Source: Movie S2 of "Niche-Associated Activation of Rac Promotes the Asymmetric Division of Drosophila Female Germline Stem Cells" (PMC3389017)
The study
The authors ask how a germline stem cell (GSC) in the Drosophila ovary, which touches a niche of somatic cap cells at the anterior of the germarium, sets its division plane and its response to niche signals. They use fixed tissue, mutants and live imaging.

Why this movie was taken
It is part of the basic description of centrosome behaviour in living interphase female GSCs; no Rac or Apc2 perturbation is mentioned for it. Green is GFP-tagged Centrosomin (GFP-Cnn), a pericentrosomal protein that marks centrosomes, expressed in the germ line by Nos-Gal4. Red is the live DNA dye Draq5, which labels nuclei of the somatic niche cells and, more weakly, undifferentiated anterior germline cells. The boundary between GFP-Cnn and bright Draq5 marks the cap cell-GSC interface. Single two-colour panel. Each frame is a projection of eight 1 µm confocal slices (63× water lens, spinning disk), one frame per minute for about 30 min. There is no printed clock or scale bar.

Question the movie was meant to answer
Where are the centrosomes of a living interphase GSC relative to the niche interface, and do their positions change during filming?

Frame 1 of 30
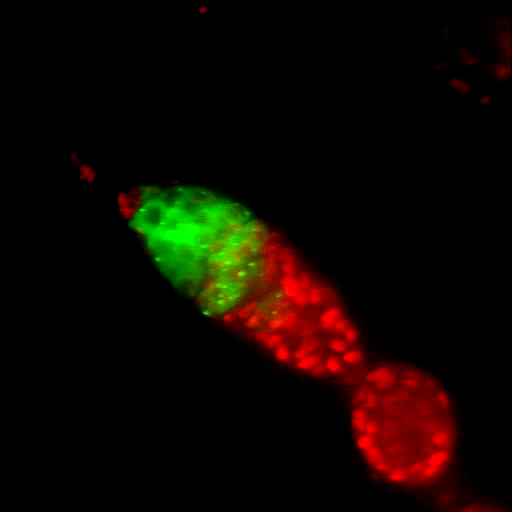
The Drosophila germarium is an assembly line for egg chambers, fed by two or three germline stem cells held against somatic cap cells at its anterior tip. From other work, the cap cells supply Dpp, a BMP signal that keeps bam off in nearby germ cells (PMC7010594). A GSC normally divides roughly perpendicular to this interface, so one daughter keeps contact and the other becomes a cystoblast, founding a 16-cell cyst. Interphase centrosomes could prefigure that axis, as in male GSCs, but one fixed-tissue study found no consistent position in females (PMC1971134). The movie asks whether they sit at the niche interface and stay there.

Here the tissue is well ordered. Bright Draq5 nuclei cap the anterior tip, probably cap cells with terminal filament cells, directly abutting germ cells filled with GFP-Cnn. One germ cell beside them, probably a GSC, has a round, GFP-excluding nucleus, consistent with interphase. A sharp Cnn punctum lies between this nucleus and the cap cells, and a second, set in brighter cytoplasm, lies almost opposite, on the nucleus's posterior side. They are probably the GSC's two centrosomes, one niche-facing and one away from it, though cell boundaries are unlabelled and depth is projected. The strong cytoplasmic pool is likely excess transgenic Cnn. Puncta are more numerous farther back, as expected for multicellular cysts. Germline GFP then fades where somatic nuclei, mainly follicle cells, predominate; behind them, a follicle epithelium already encloses a budded egg chamber.

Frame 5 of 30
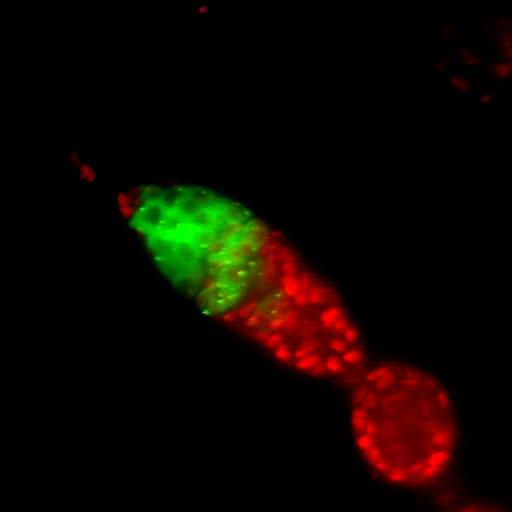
The GSC appears to stay in interphase over these four minutes, with no sign of spindle assembly: the probable stem cell beside the cap cells keeps its round, GFP-excluding nucleus. The Cnn punctum between that nucleus and the cap cells persists, and so does the one across the nucleus, with their spacing and axis unchanged. If they are this cell's pair, neither centrosome is migrating now. Such steadiness would fit centrosomes held in place, probably by microtubules engaging the cortex, though four minutes is too short to separate anchoring from slow movement, and the projection cannot prove that both belong to one cell.

Farther back, puncta in the cyst region change a little in brightness, whereas several at the germarium's edge hold their places. Follicle cell nuclei also look slightly different, so a small tissue or focus shift may explain much of this, and I would not call it centrosome migration.

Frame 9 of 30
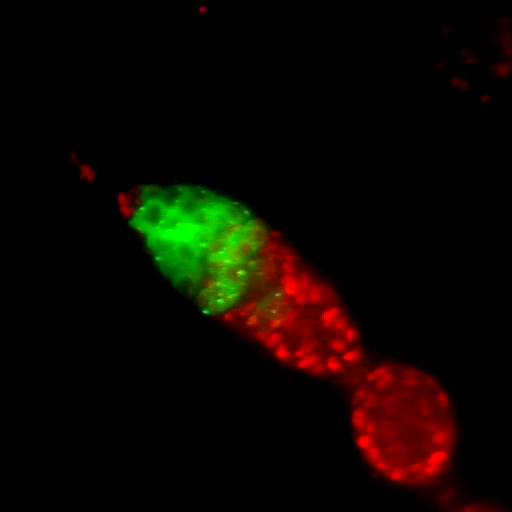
The niche and the probable GSC show no clear change over these four minutes. The stem cell keeps its round, GFP-excluding nucleus next to the cap cells, so it still looks like an interphase cell, as expected from other work, where a GSC cycle takes roughly 12-15 hours, much of it in G2 (PMC7010594, PMC8489027). The Cnn punctum on its niche side remains distinct, and the one on the far side of the nucleus also holds its place, so the probable centrosome pair keeps both its spacing and its orientation to the interface. This is compatible with a held niche-side centrosome without demonstrating what holds it.

Farther back, the weakly GFP-positive germline among the follicle cells also keeps its few Cnn puncta in place. These are probably cyst centrosomes. In older cysts, centrosomes are known to move through ring canals toward the oocyte (PMC8241486), probably over hours, so their stillness here does not rule that out. Stillness over minutes is therefore not unique to the niche, and cannot by itself show niche-dependent anchoring.

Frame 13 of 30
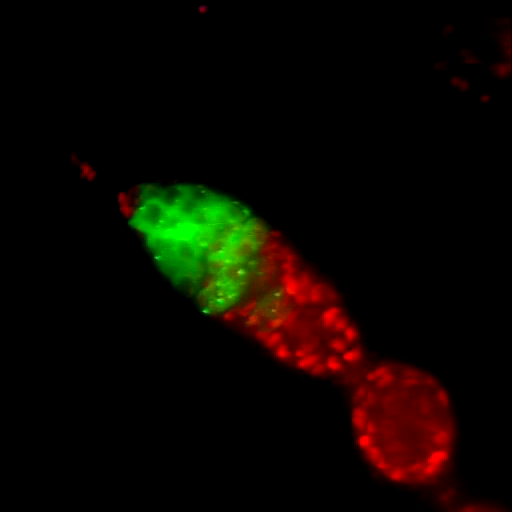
The germarium again shows no clear biological change, so the probable GSC has now stayed in interphase for twelve minutes. Its nucleus still excludes GFP-Cnn beside the cap cells, and neither of the Cnn puncta on opposite sides of it has brightened strongly. That is mildly informative: in fly cells, Polo kinase drives Cnn to assemble into a larger pericentriolar scaffold before mitosis, and interphase GSC centrosomes carry only a thin layer (PMC11586520), so a cell nearing division should show growing, brighter centrosomes. Here the niche-side punctum is, if anything, slightly weaker, which fits small interphase centrosomes, although the cytoplasmic Cnn pool could hide a modest increase, especially at the posterior one.

The brighter puncta at the germarium's edge and the two in the weakly labelled germline among the follicle cells also keep their positions. One punctum at the posterior border of the cyst region has faded steadily without moving, more likely because it is leaving focus than because its Cnn is being lost. I see no centrosome migration. A longer static period makes rapid wandering less likely, but still does not reveal what holds any centrosome in place.

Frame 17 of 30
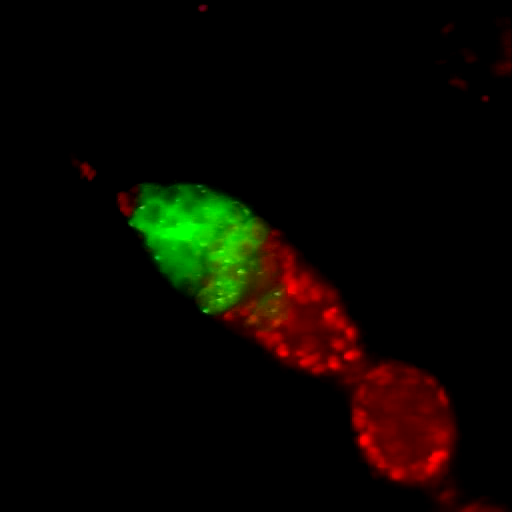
The probable GSC most likely remains in interphase after sixteen minutes, but its nucleus now stands out less clearly from the surrounding GFP-Cnn. The Cnn punctum between that nucleus and the cap cells has also weakened, while the one across the nucleus stays about as distinct as before. A nucleus losing contrast could mean GFP-Cnn entering through a permeable envelope, as happens in GSC mitosis, but then both centrosomes should be bright and a spindle should follow; neither is seen. Cap cell and egg chamber detail changes too, so a small focus shift explains this better.

Both puncta keep their positions and spacing, so the probable centrosome pair has not reoriented. The germline corner beside the cap cells looks sharper, but it is no brighter than the cytoplasm behind it and need not be a centrosome. Elsewhere, the cyst-region puncta, including the two among the follicle cells, largely hold their places. A stationary niche-side centrosome is increasingly likely; niche-specific anchoring remains unproven.

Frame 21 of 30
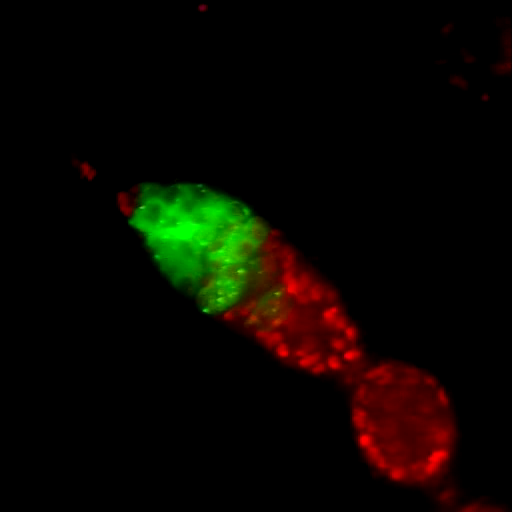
The probable GSC shows no sign of division at twenty minutes: its nucleus, now less contrasted than at the start, still excludes much of the GFP-Cnn. The Cnn punctum between that nucleus and the cap cells is still weak but keeps its place, and its probable partner stays across the nucleus. The sharp look of the germline corner beside the niche varies without rising above the cytoplasm, so it tells us nothing about Cnn gain or loss. Because both puncta outlast the focus shift noted earlier, they are lasting structures rather than noise, probably the two centrosomes of this cell.

If so, something may be holding the niche-facing one near the interface, perhaps microtubules linked to the cortex. From other work, the spectrosome, a membrane-skeletal organelle usually on the niche side, helps orient the female GSC spindle, but it is unlabelled here. The partner and the cyst puncta, including those among the follicle cells, hold their positions too, so slow interphase dynamics remain an alternative to niche anchoring.

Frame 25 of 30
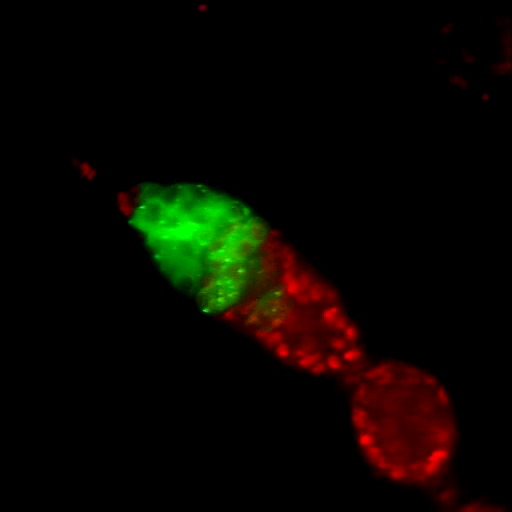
The probable GSC has now spent twenty-four minutes without any sign of mitosis, its nucleus still darker than the surrounding GFP-Cnn. The Cnn punctum between that nucleus and the cap cells is clearer again in the same place, so its earlier weakening was not lasting loss of Cnn. Its probable partner remains across the nucleus, and most cyst puncta hold their places, including those among the follicle cells; the punctum at the posterior border of the cyst region has nearly vanished in place, probably out of focus. If the niche-side punctum is the GSC's centrosome, it is not wandering on this time scale.

The follicle cells also keep their nuclear pattern in the germarium and around the budded egg chamber. From other work, egg chambers rotate consistently from about stage 5, whereas filmed stage 1 chambers did not rotate and many stage 2-4 chambers stay still (PMC5507772). A stationary young chamber is therefore expected and need not mean that culture has stopped movement. So no cell here provides an independent sign of active movement against which to judge centrosome stillness. The steadiness fits anchoring, but equally fits slow interphase dynamics.

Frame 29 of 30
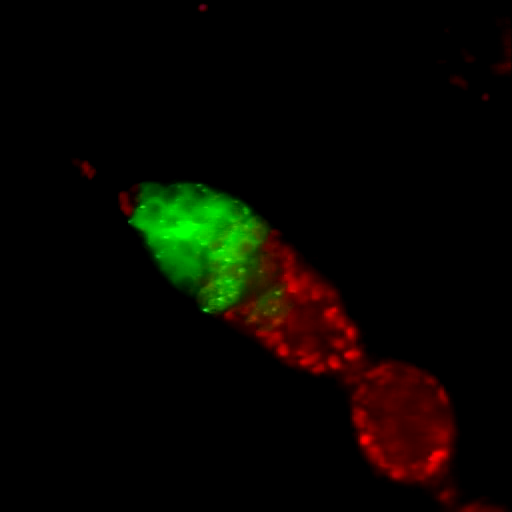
The probable GSC reaches twenty-eight minutes of filming apparently still in interphase: its nucleus is less contrasted than at the start but remains darker than the cytoplasm. The Cnn puncta on its niche side and across the nucleus remain in place, with no marked brightening that would suggest mitotic maturation. Most cyst puncta and the follicle cell nuclei also keep their arrangement, apart from fading that fits a slight focus shift.

The probable niche-facing centrosome has therefore moved less than about a tenth of a nuclear diameter relative to the tissue, and the axis joining it to its partner has turned by less than about 5°. In male fly GSCs, one centrosome is held at the niche-facing cortex through most of interphase, probably by astral microtubules and cortical Apc2; a similar link is plausible here but untested. Whether females do this is disputed: other live imaging found interphase centrosomes randomly placed, settling on opposite sides of the nucleus about 34 minutes before mitosis (PMC8489027). This cell could thus be showing lasting anchoring or a late G2 arrangement. Half an hour is only about 3-4% of a 12-15 hour cycle, so slower repositioning remains possible.

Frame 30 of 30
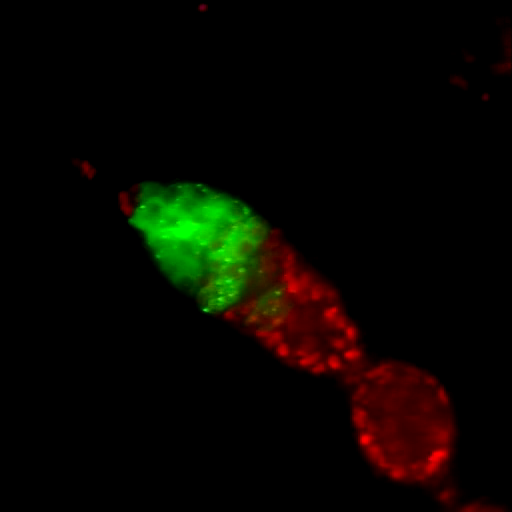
The probable GSC ends the movie apparently still in interphase: over this last minute its nucleus remains darker than the surrounding GFP-Cnn, and the Cnn punctum between it and the cap cells stays in place, as does its probable partner across the nucleus. The germline corner beside the niche changes slightly in sharpness, as it has before, which does not show Cnn loss. The cyst puncta and follicle cell nuclei are otherwise unchanged over this minute.

Over about half an hour, then, the movie supports a stable, probably centrosomal Cnn focus near the niche interface, with a second focus on the opposite side of the nucleus. If both belong to this GSC, the cell is keeping one centrosome where it might later anchor a spindle pole and help leave one daughter at the niche. What holds it is not shown: the partner and most cyst puncta were nearly as still, no division followed, and the cell boundary could not be resolved.

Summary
Cap cells at the anterior tip of the germarium hold germline stem cells (GSCs). From other work, they supply the BMP signal that blocks differentiation, and a division perpendicular to the interface keeps one daughter in contact. A centrosome held near the niche could prepare that axis.

At 0 min, a probable GSC lies beside Draq5-bright niche nuclei with a round nucleus excluding GFP-Cnn, as in interphase. A Cnn punctum lies between that nucleus and the cap cells, and a second lies almost opposite, across the nucleus; both remain in every interval to 29 min. The niche-side one is weakest around 16-20 min and then recovers. The nucleus gradually loses contrast, mainly after about 10 min, but stays darker than the cytoplasm. With no strong Cnn brightening or spindle-like rearrangement, interphase remains likeliest. Most cyst centrosomes and the follicle cells keep their arrangement, while a few cyst puncta fade in place. Draq5 falls smoothly to about half throughout the tissue, probably mostly through bleaching.

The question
Largely answered. One probable centrosome lies at the niche side of the GSC and the other across the nucleus, about 1.4 nuclear diameters away. Over 29 min the niche-side one moves less than about a tenth of a nuclear diameter relative to the tissue, and the axis between them turns by less than about 5°. In the companion movie, where one GSC centrosome migrates, the same axis turns by about 13°, so motion of that size would have been seen. The movie therefore supports a stationary pair with one centrosome near the niche. Ownership of both puncta is probable, not proven, because GSC boundaries are unresolved, depth is projected away, and cytoplasmic GFP-Cnn is strong. Most other puncta are equally still, so niche anchoring is not shown. Other groups found no consistent interphase position in female GSCs (PMC1971134, PMC8489027), so one cell cannot settle the general rule.

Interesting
First, GFP-Cnn falls sharply from the anterior germline to the cyst among follicle cells. This could reflect weaker Nos-Gal4 drive, Cnn turnover or dilution as cysts grow; the gradient is clear, its cause is not. Comparing Nos-Gal4-driven GFP alone with endogenously tagged Cnn would separate driver activity from protein loss.

Second, that weakly labelled cyst keeps two clear Cnn puncta and some fainter ones, far fewer than one per cell would give. They may be clusters of centrosomes gathering toward the future oocyte, though weak expression or limited depth could hide others; my confidence is low to moderate. Co-labelling Orb, ring canals and centrioles, with hours of 3D imaging, would test this.

Third, the dark centre of the probable GSC nucleus becomes shallower and appears to shift by up to a fifth of its diameter, away from the posterior punctum, while the two puncta hardly move. A focus change is most likely, but the nucleus may be moving between steady centrosomes; GFP entry through a permeable envelope is poorly supported without brighter centrosomes. My confidence in a biological change is low. A nuclear-envelope marker and single-slice imaging would distinguish these.

